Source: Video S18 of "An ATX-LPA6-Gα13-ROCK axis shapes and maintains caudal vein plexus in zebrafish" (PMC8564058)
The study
The authors use zebrafish mutants and inhibitors to test what the LPA-producing enzyme ATX and the LPA receptor LPA6 do in the caudal vein plexus (CVP), a network of veins in the embryonic tail.

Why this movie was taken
It tests the response to OMPT, a stable LPA6 agonist, in an lpar6a-/-/lpar6b-/- embryo. The embryo was treated with the ATX inhibitor ONO-8430506 from 25 hpf, which gives enlarged CVP vessels whatever the genotype. At 36 hpf it was embedded in agarose and injected near the heart with 1 nl of 1 mM OMPT plus 0.2% Evans blue. Confocal, single panel. Grey is presumably fli1:EGFP (endothelial cells); red is presumably Evans blue, marking where the injected solution is. From dorsal to ventral, the vessels are intersegmental vessels, caudal aorta and CVP. Imaged every 10 s for 5 min according to the video legend; no clock or scale bar is visible in the frames supplied.

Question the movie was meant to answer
After the injected solution enters the circulation, do the size and shape of the CVP vessels change, and if so when, where and by how much?

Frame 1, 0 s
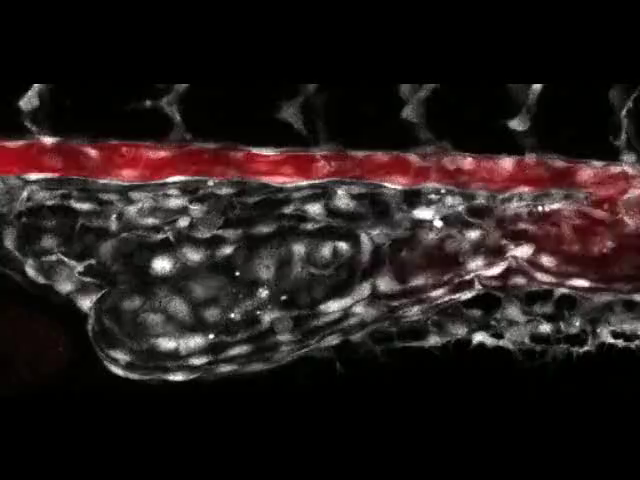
The caudal circulation is a loop. The caudal aorta carries blood tailward, and blood returns toward the heart through the CVP, a venous network lined by thin endothelial cells, with intersegmental vessels running dorsally. ATX makes LPA, and LPA6 normally signals through G12/13 and Rho, which in many cells drives actomyosin contraction. LPA made by ATX could therefore help endothelial cells limit venous calibre. OMPT bypasses the blocked ATX by acting on the receptor directly. This embryo lacks both lpar6a and lpar6b, so the test is whether OMPT can still change the vein; any narrowing would need another receptor or a non-specific cause.

At this moment the injectate is midway round the loop. Evans blue fills the aorta and has entered the tailward CVP more faintly, while the headward CVP is still essentially unlabelled, as expected if the solution turns at the tail and returns through the veins. Endothelium there is probably meeting little OMPT yet, so this is close to a pre-exposure baseline, though not for the tailward veins. The headward CVP is widely dilated and bulges ventrally, its wall stretched around a large lumen, consistent with ATX inhibition. Tailward, the ventral plexus keeps a finer mesh of small spaces between endothelial strands.

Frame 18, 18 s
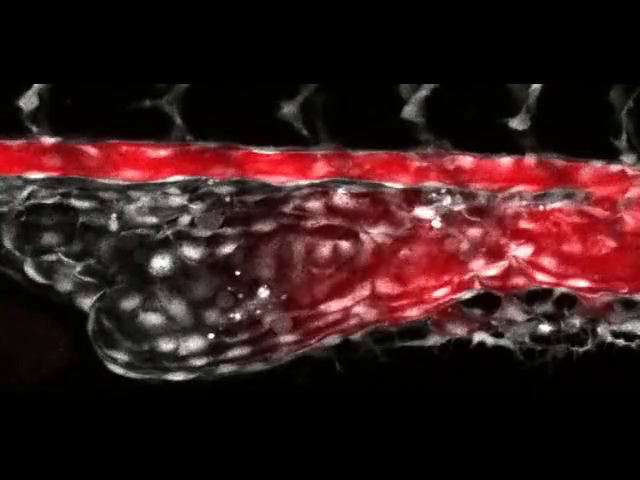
The injectate is now moving headward through the CVP, so endothelium along the tailward and middle plexus is being exposed to it. Evans blue strengthens first in the tailward veins, then in the middle stretch. It fades gradually into the dilated headward sac, most of which is still unlabelled. This graded front, without a sharp edge, probably reflects slow flow and mixing with resident blood in an overly wide lumen. A fainter signal also enters some ventral mesh spaces, so at least part of that mesh appears to connect with the main channel.

The vein wall has not visibly responded. Where dye is strongest, the endothelial strands keep their branch points and spacing, and the sac's ventral wall holds its outline. This fits the loss of LPA6, but exposure is recent and Evans blue only approximates OMPT delivery. The headward sac, barely reached, cannot yet count as a non-response.

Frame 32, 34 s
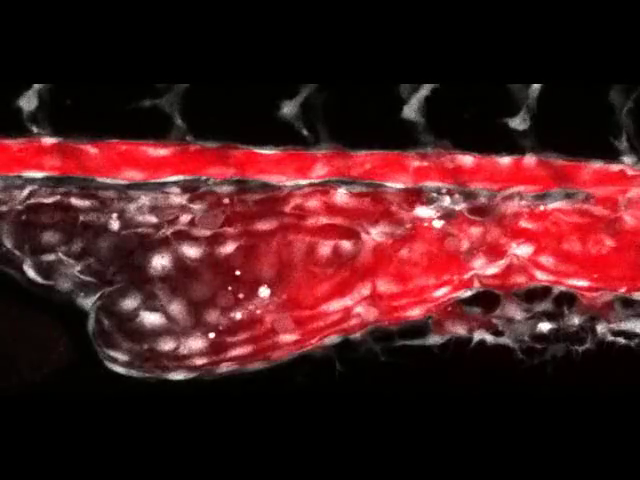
The injectate has now pushed into the dilated headward sac, so the most distended endothelium is being exposed. Evans blue becomes intense through the middle plexus and the sac's tailward half, and a weak tint reaches the most headward veins. The sac's rounded ventral end lags behind, probably because returning blood mixes slowly into that wide recess. Several dark gaps in the ventral mesh stay unlabelled beside dyed spaces; these are probably tissue between vessels or poorly perfused pockets.

The endothelium still shows no contraction. The sac's ventral wall keeps its outline, and nuclei and strands around the brightest lumen hold their spacing as dye rises. In the tailward and middle plexus, exposed longest, this increasingly supports a lack of rapid response, as expected if OMPT needs LPA6 to engage Rho and actomyosin. The sac's headward end has had only weak exposure. No dye visibly spreads beyond the ventral wall, so there is no sign of gross leakage.

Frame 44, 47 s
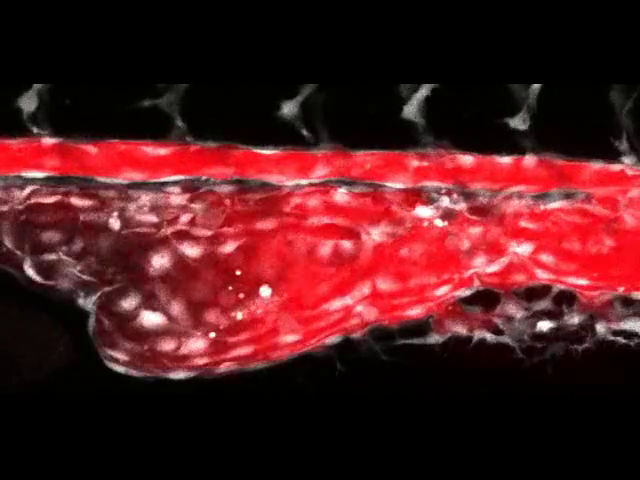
The injectate keeps working into the distended sac, and the endothelium still lets it fill without narrowing. Intense Evans blue now reaches the middle of the sac and follows its ventral floor headward, while the rounded end and the most headward veins gain only a moderate tint. The broad gradient persists, supporting slow exchange with resident blood. Small bright bodies and rounded, weakly fli1-positive cells keep their places as dye rises around them, so they are probably attached to the wall rather than carried in the flow.

The sac's outline and the spacing of its endothelial nuclei remain the same, so nothing here suggests actomyosin shortening. The tailward half of the sac can now be added to the tested, non-responding region, in line with a need for LPA6; the rounded end still needs fuller exposure. Several ventral mesh gaps stay dark beside well-filled vein, which favours tissue between vessels over merely delayed perfusion.

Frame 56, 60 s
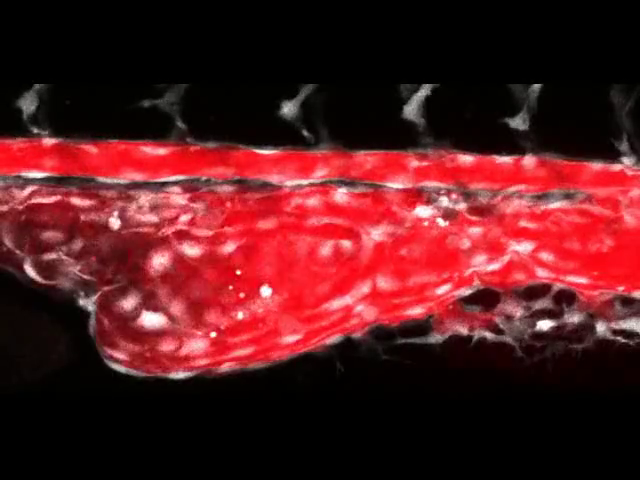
The injectate is now reaching the last under-exposed endothelium, and the vein still does not narrow. Evans blue strengthens along the sac's ventral floor into its rounded end, through the dorsal channels under the aorta, and in the most headward veins. The lumen between these routes, at the sac's headward edge, stays darker, so blood there probably exchanges slowly.

The rounded end's wall keeps its outline as dye rises, and its endothelial nuclei hold their spacing, so more of the sac joins the region without visible contraction. This remains consistent with OMPT needing LPA6, but the rounded end's exposure is recent, and this embryo alone cannot show that the delivered dose would constrict a vein with the receptor.

The intersegmental vessels show almost no dye although the aorta beneath them has been full throughout; they probably carry little flow or lack open lumens here, making the CVP the main return path in view.

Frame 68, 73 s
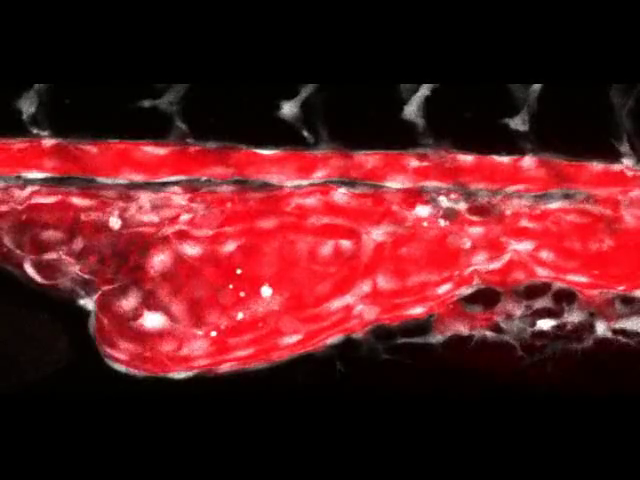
The injectate is now displacing the last poorly labelled blood at the headward end of the plexus, and the vein takes it in without narrowing. Evans blue becomes strong through most of the rounded end and rises in the most headward veins. The dark lumen between them shrinks to a smaller, mottled pocket. The mottling probably comes from unlabelled blood cells lingering in dyed plasma, as Evans blue largely binds plasma albumin, which would support slow flow there.

The endothelium keeps its geometry. The notch between the sac and the neighbouring headward vein neither tightens nor opens, the rounded ventral wall holds its outline, and nuclei around it keep their spacing. The rounded end now counts as substantially exposed, so lack of delivery is a weaker explanation for its stillness. This fits a need for LPA6 upstream of contraction, but a slower response is still possible, and proof that the receptor is required rests on comparison with LPA6-competent embryos.

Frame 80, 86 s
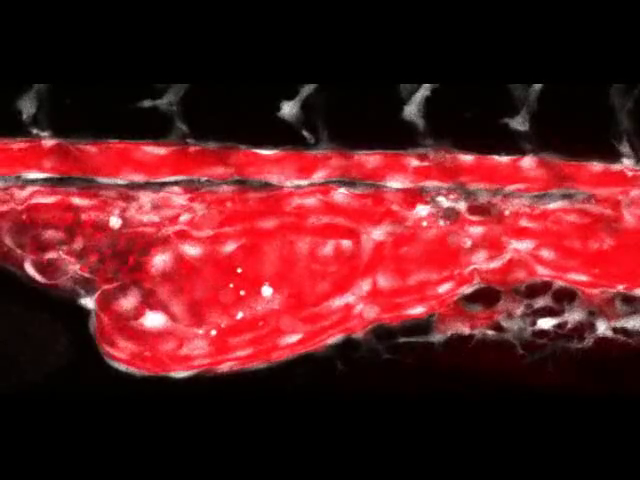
The remaining poorly mixed blood at the headward end keeps exchanging with injectate, and the sac around it still does not narrow. Evans blue strengthens most in the headward dorsal channel under the aorta, which is probably a main route out of the sac. The mottled pocket below it brightens in specks rather than evenly, as expected if dyed plasma seeps between slow or packed blood cells. The small rounded compartment headward of the notch gains only a little dye, so it is probably a side pocket with weak through-flow.

The notch, the pocket's endothelial rim and the sac's rounded wall all hold their shape, and the sac's depth below the aorta stays within about half a percent. The tailward vein, exposed longest, is less certain: its ventral edge lies about 2% of the vein's depth more dorsal than at 60 s. That is small, but it moves steadily while the aorta stays still, so a slow narrowing may be starting there. The sac itself remains unresponsive so far; the headward side pocket is still weakly tested.

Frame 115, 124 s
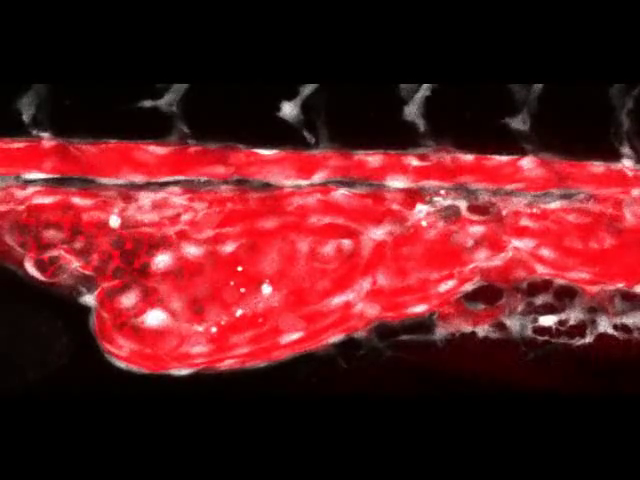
The vein begins to narrow slowly, starting tailward. Over this stretch the tailward vein's ventral wall and the mesh beneath it rise toward the aorta, leaving the vein about 5% shallower than at 60 s. The much larger sac has lost only about 1% of its depth. The tailward endothelium met the injectate first, so this order could reflect exposure, but falling venous pressure or a wall of different stiffness could also give it. The aorta keeps its place and width, so the embryo as a whole is not shifting.

The blood at the headward end now looks like packed, slow cells bathed in dyed plasma. The mottled pocket resolves into rounded, cell-sized dark bodies with Evans blue threading between them, supporting the earlier guess that the mottling came from unlabelled blood cells. In the last stretch many of these bodies, including a cluster in the small side pocket, nearly hold their places, so local flow is probably close to stalled. The injection itself, a weakened heartbeat or the overly wide lumen could each slow flow here; the movie cannot separate them. Dyed plasma now outlines the cells in the side pocket, so that last weakly tested endothelium is exposed too.

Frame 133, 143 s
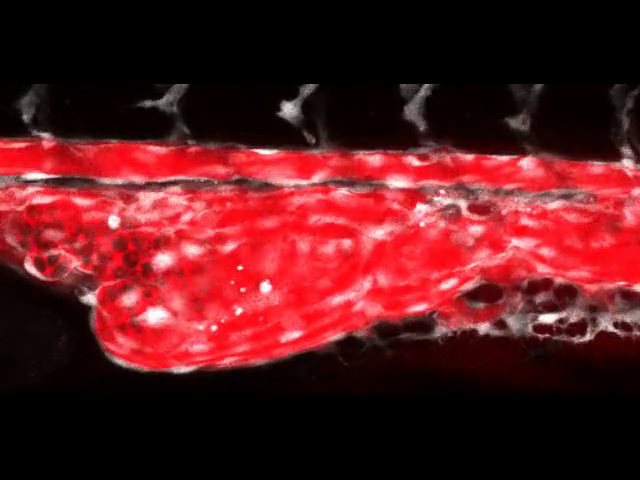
The narrowing now becomes measurable in the sac too, while blood at its headward end comes close to stasis. The sac's ventral wall rises, and its depth is about 1.5% below the start; the tailward vein has lost about 6%. The aorta stays fixed, so this is a real, slow movement of the vein wall rather than drift. It is gradual and has no sharp onset, which fits a fall in filling pressure at least as well as endothelial contraction.

The same few dark bodies, probably erythrocytes, keep their places in the pocket and in the small side compartment, with only slight shifts. Evans blue rises modestly around them, so each stands out more crisply and the murky areas between them clear. Plasma can therefore still exchange by diffusion or slow seepage without carrying the cells along, and endothelium here should go on meeting OMPT despite the weak flow.

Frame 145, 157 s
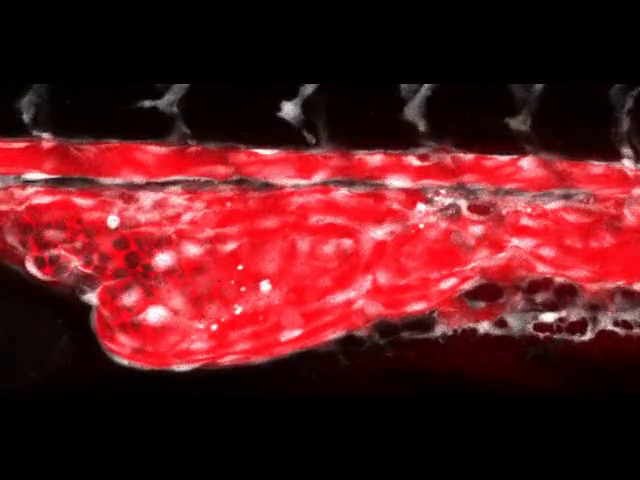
The vein keeps flattening slowly around nearly still blood. The sac's ventral wall rises by roughly another 1% of its depth, bringing the loss to about 2.5% in the sac and 8% in the tailward vein, while the aorta does not move. The notch and the side compartment's rim change little, so the movement is mostly in the ventral wall. A brisk contraction would be expected to be faster; slow recoil as pressure falls or weak endothelial shortening could each look like this.

In the headward pocket the same dark cells, probably erythrocytes, remain recognisable and shift only slightly, while Evans blue between them barely rises, so plasma there is probably approaching the dye level of the main channel. The near-stasis reading applies only to these resolved cells, because fast-moving cells elsewhere would blur out.

A very faint tint ventral to the tailward plexus, which has been building for more than a minute, has levelled off, while an even fainter one between the intersegmental vessels is still rising. Glow from the bright lumen could explain the first; the second could be slight dye escape. There is still no gross leak.

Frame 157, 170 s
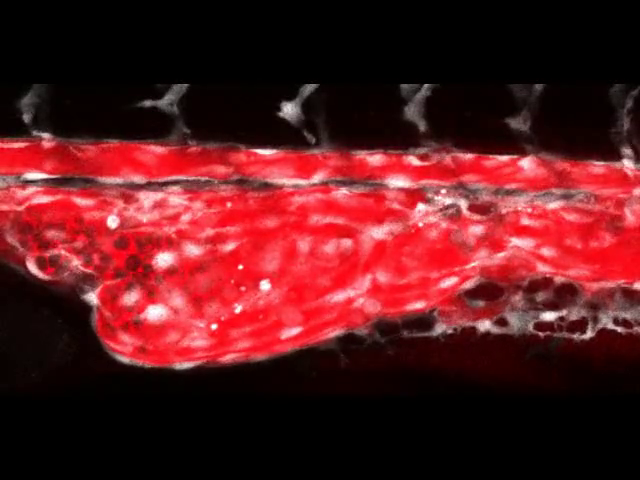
The plexus continues to narrow gradually from its ventral side. The sac's ventral wall rises by another 1% or so, leaving the sac nearly 4% shallower than at the start and the tailward vein about 9% shallower. Inside the sac, the small bright body near the floor has risen more than the one near the centre, bringing them about 5% closer than at 73 s. The sac is therefore flattening, not simply being carried dorsally. The rounded end has been strongly exposed for about a minute and a half, so a fast Rho-actomyosin response of the kind expected from LPA6 looks unlikely, but a slow change of some kind is under way.

The larger dark cells, probably erythrocytes, stay put in the headward pocket, and a short row of dark profiles beside them, at the sac's edge, becomes clearer. A few cells may be settling or drifting slowly into view. The faint tint ventral to the tailward plexus does not spread further, so gross leakage there gains no support.

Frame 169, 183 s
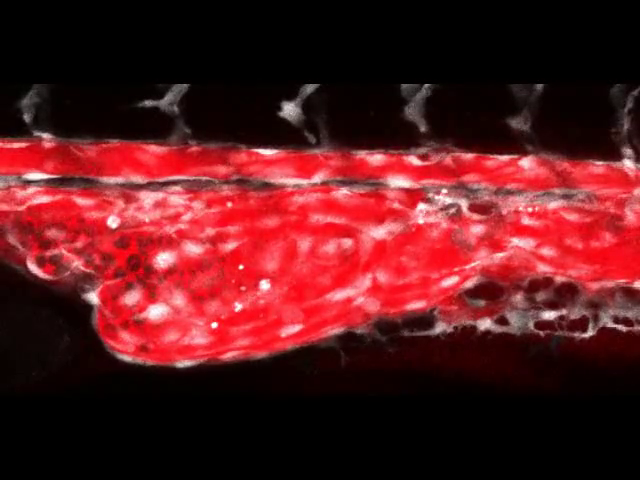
The sac keeps flattening by about 1% of its depth in this interval, and the blood it holds is growing more crowded. Its depth is now nearly 5% below the start, and the bright body near the floor continues to approach the central one. The rounded end's headward edge also starts to draw tailward slightly. Because the aorta and the endothelial nuclei just beneath it stay where they were, the vein is losing height from its ventral side.

Faint dark mottling becomes a little clearer tailward of the trapped cells, toward the middle of the sac. More erythrocytes are probably slowing or settling there, enough to be resolved in dyed plasma, although a small shift in focus could look similar. In the headward side compartment the dark cells also change position slightly and dyed plasma shows more clearly between them, so they are loosely held rather than stuck.

Whether the shrinking lumen crowds the cells or weak flow lets both happen cannot be told here. The slow pace does not look like a strong receptor-driven constriction, but only comparison with receptor-competent embryos can show what the missing receptor would have added.

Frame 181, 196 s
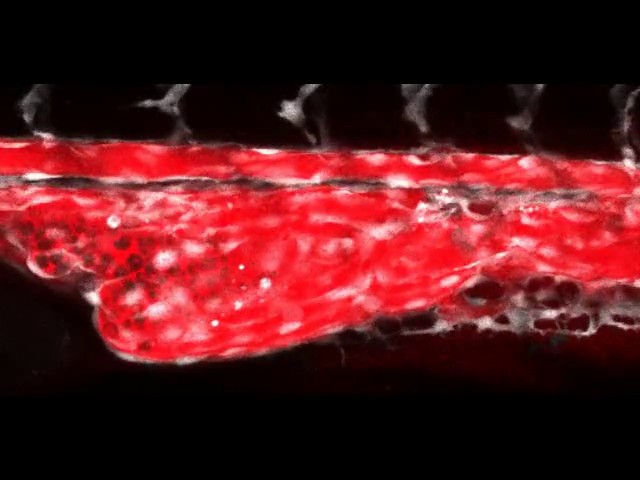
The vein goes on narrowing at the same slow rate, and the dye supply has probably levelled off. The sac's ventral wall rises by about another 1.3% of its depth, a loss of about 6% since the start, and the tailward vein is about 11% shallower. The bright body near the sac's floor closes further on the central one, so the wall is gathering inward rather than the whole tissue shifting. Falling filling pressure, stress relaxation after mounting or a contraction that does not use LPA6 remain possible. LPA4 also couples to G12/13 (PMC12948439) and OMPT is also an agonist of LPA3 (PMC12071260), so another LPA receptor is plausible, though nothing here reports one.

Evans blue is slightly weaker in the tailward vein and the middle of the sac, while the aorta is hardly changed. Mixing with resident blood or slight bleaching could explain this, so it does not show OMPT clearing. Dark mottling persists in the middle of the sac and is slightly clearer toward the rounded end, consistent with slow or settled erythrocytes, while the resolved cells in the headward pocket barely move.

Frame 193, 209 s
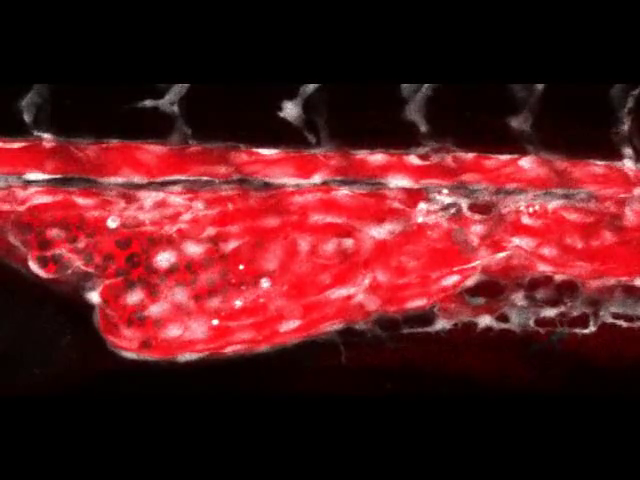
Slow or settled blood cells now occupy more of the sac as it continues to flatten. The dark mottling between the headward pocket and the middle of the sac gradually resolves into rounded, cell-sized profiles in dyed plasma. They darken almost in place rather than streaming in, so erythrocytes are probably accumulating and slowing there, extending the near-stasis tailward from the pocket. Neighbouring nuclei and the small bright bodies stay about equally sharp, which makes a focus shift less likely, though a slight change in depth or further dye fading could still add contrast.

The lumen is shrinking at the same time. The sac's ventral wall rises by a further 1.4% of its depth, about 7.5% in all, its rounded end draws tailward, and the bright body near the floor comes closer to the central one. Narrowing could therefore help to crowd the cells, or weak flow could let cells gather and the wall recoil; the timing fits both. The steady pace, about 1% of the sac's depth every ten seconds, has not quickened about two minutes after the rounded end was strongly exposed, which speaks against a brisk LPA6-type constriction.

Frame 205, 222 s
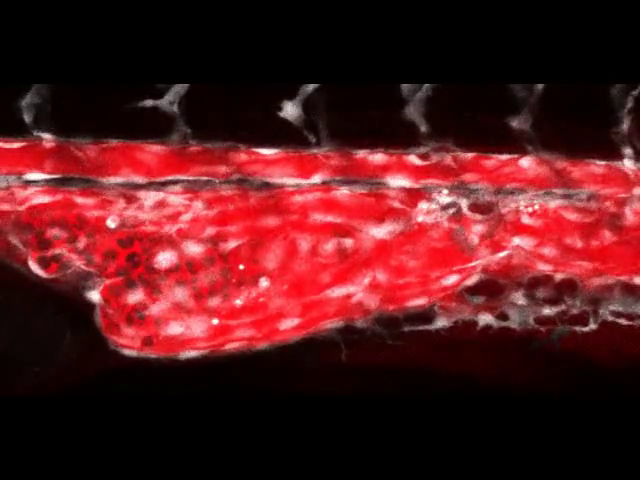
The vein keeps narrowing slowly while the blood inside the sac goes on settling. The sac's ventral wall rises by another 1.3% of its depth, so nearly 9% has been lost since the start, and the tailward vein is about 14% shallower. The aorta keeps its width and place, so the loss of calibre is on the venous side.

Just tailward of the headward pocket, a few dark profiles beside a large endothelial nucleus become slightly more distinct, and the cells already resolved in the pocket hardly move. This fits erythrocytes lingering in slow, dyed plasma. I earlier read their darkening in place as slowing there, but scans several seconds apart cannot exclude cells arriving between them.

Evans blue starts to weaken clearly in the aorta and the tailward vein, while it stays strong in the sac. The upstream vessels fading first suggests that blood with less dye is now arriving, so some circulation continues despite the stalled cells. Dye does not report active OMPT, so the sac's exposure to it cannot be read directly.

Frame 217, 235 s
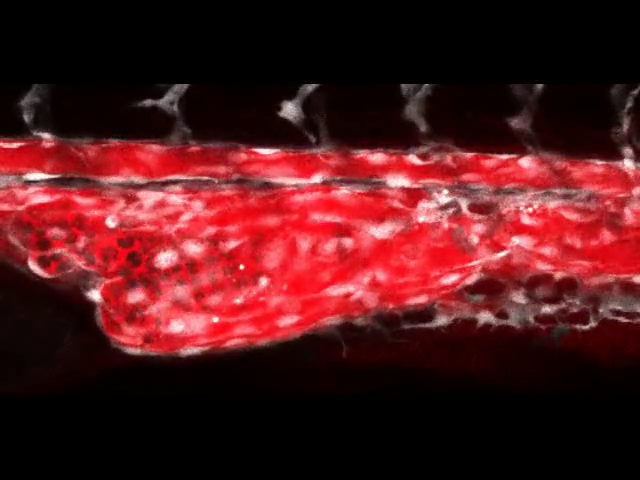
The sac flattens further, and its blood cells pack into a clearer array. The ventral wall rises by about 1.5% of the sac's depth, bringing the loss to about 10% in the sac and 15% in the tailward vein. The bright body nearest the floor moves dorsally with it while the more central one stays put, so the floor is approaching the centre. The neighbouring ventral mesh rises as well, so either the whole ventral side is settling as the vein empties, or the vein is pulling its surroundings up. The steady drift over many scans rules out jitter, but it does not distinguish falling luminal pressure from slow active shortening.

Beside the large endothelial nucleus, the dark profiles gradually sharpen into a looser, more regular array extending toward the small bright bodies, probably erythrocytes still gathering or slowing in dyed plasma. The cells already resolved in the headward pocket hardly move. Evans blue continues to weaken in the aorta and tailward vein ahead of the sac, in line with less dyed blood coming round.

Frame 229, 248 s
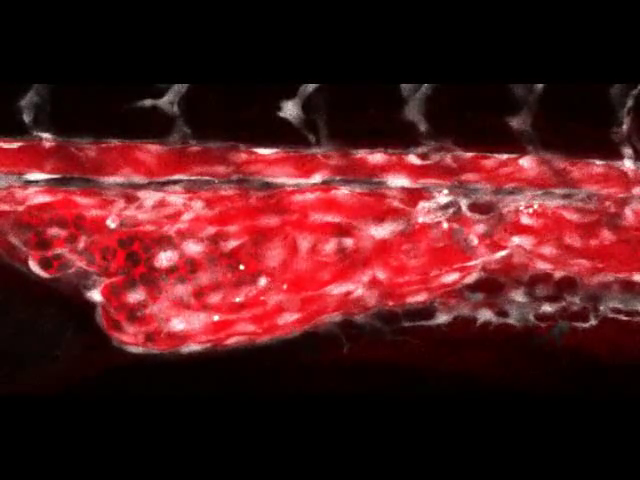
The vein remains wide but keeps narrowing, its ventral floor rising by a further 1.3% of the sac's depth. The sac is now about 12% shallower than at the start. The bright body nearest the floor moves with the wall while the central body and the aorta stay put, and the rounded end's headward edge draws tailward, so the sac shrinks on its ventral and headward sides. The ventral mesh lifts with it. The change is diffuse and steady rather than a sudden pull at one place, so falling luminal pressure explains it at least as well as endothelial shortening.

The blood cells between the large nucleus and the bright bodies lose the regular array they had formed and become patchier, without a clear direction of travel. They are thus probably loosely held erythrocytes still rearranging in slow plasma. This supports sluggish flow rather than a firmly packed plug.

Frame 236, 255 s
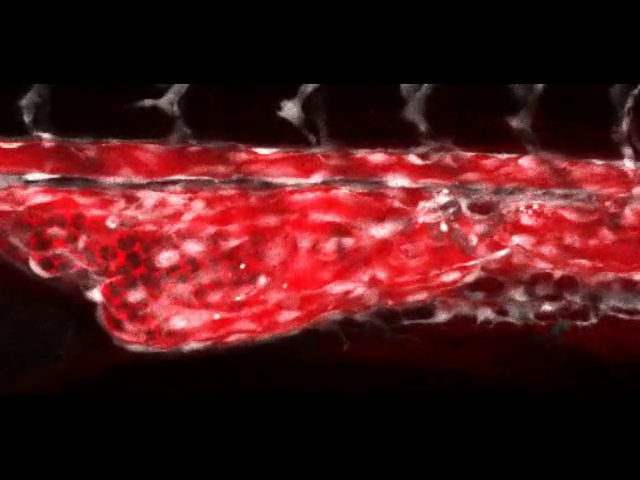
The slow narrowing continues, with the sac losing about 1% of its depth in these few seconds and standing about 12–13% below its starting depth. The rounded end keeps flattening and its headward edge keeps drawing tailward, while the aorta stays still. Nothing marks a sudden constriction, and the vein is still wide about three minutes after strong dye reached the rounded end.

Evans blue is weaker in the aorta and now also in much of the sac, letting endothelial nuclei show through better. Because the aorta faded before the sac, dilution with blood carrying less dye is a likely part of the cause, though bleaching may add to it. It says little about OMPT, which the dye does not report directly. Dark mottling is a little more extensive in the middle of the sac, consistent with erythrocytes lingering there, though the weaker dye could also change their contrast. The cells in the headward pocket hardly move.

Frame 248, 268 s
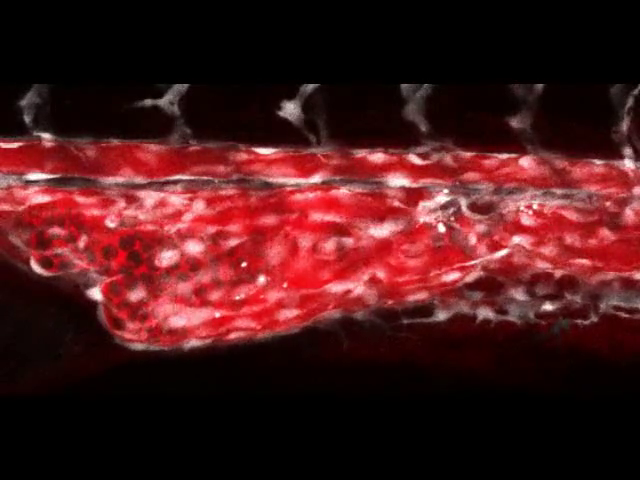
The vein loses a further 1% of its depth, and its contents now rise along with its floor. The small bright body near the sac's centre and the one near the floor both end about 1% of the sac's depth more dorsal, while the aorta holds still. Having come about 20% closer since the start, these two bodies now keep nearly the same spacing, so the flattening may have shifted to the dorsal half of the sac. The sac stands nearly 14% below its starting depth, and its rounded end is visibly flatter. A slow loss of filling pressure, tissue settling or weak shortening could each continue in this way; a fast LPA6-type constriction would not be expected to look so gradual.

Evans blue weakens a little further in the aorta and sac, probably through dilution or bleaching. Dark profiles tailward of the large endothelial nucleus become less distinct, while those in the headward pocket stay recognisable, so probable erythrocytes are still loosely rearranging beside a nearly stalled group.

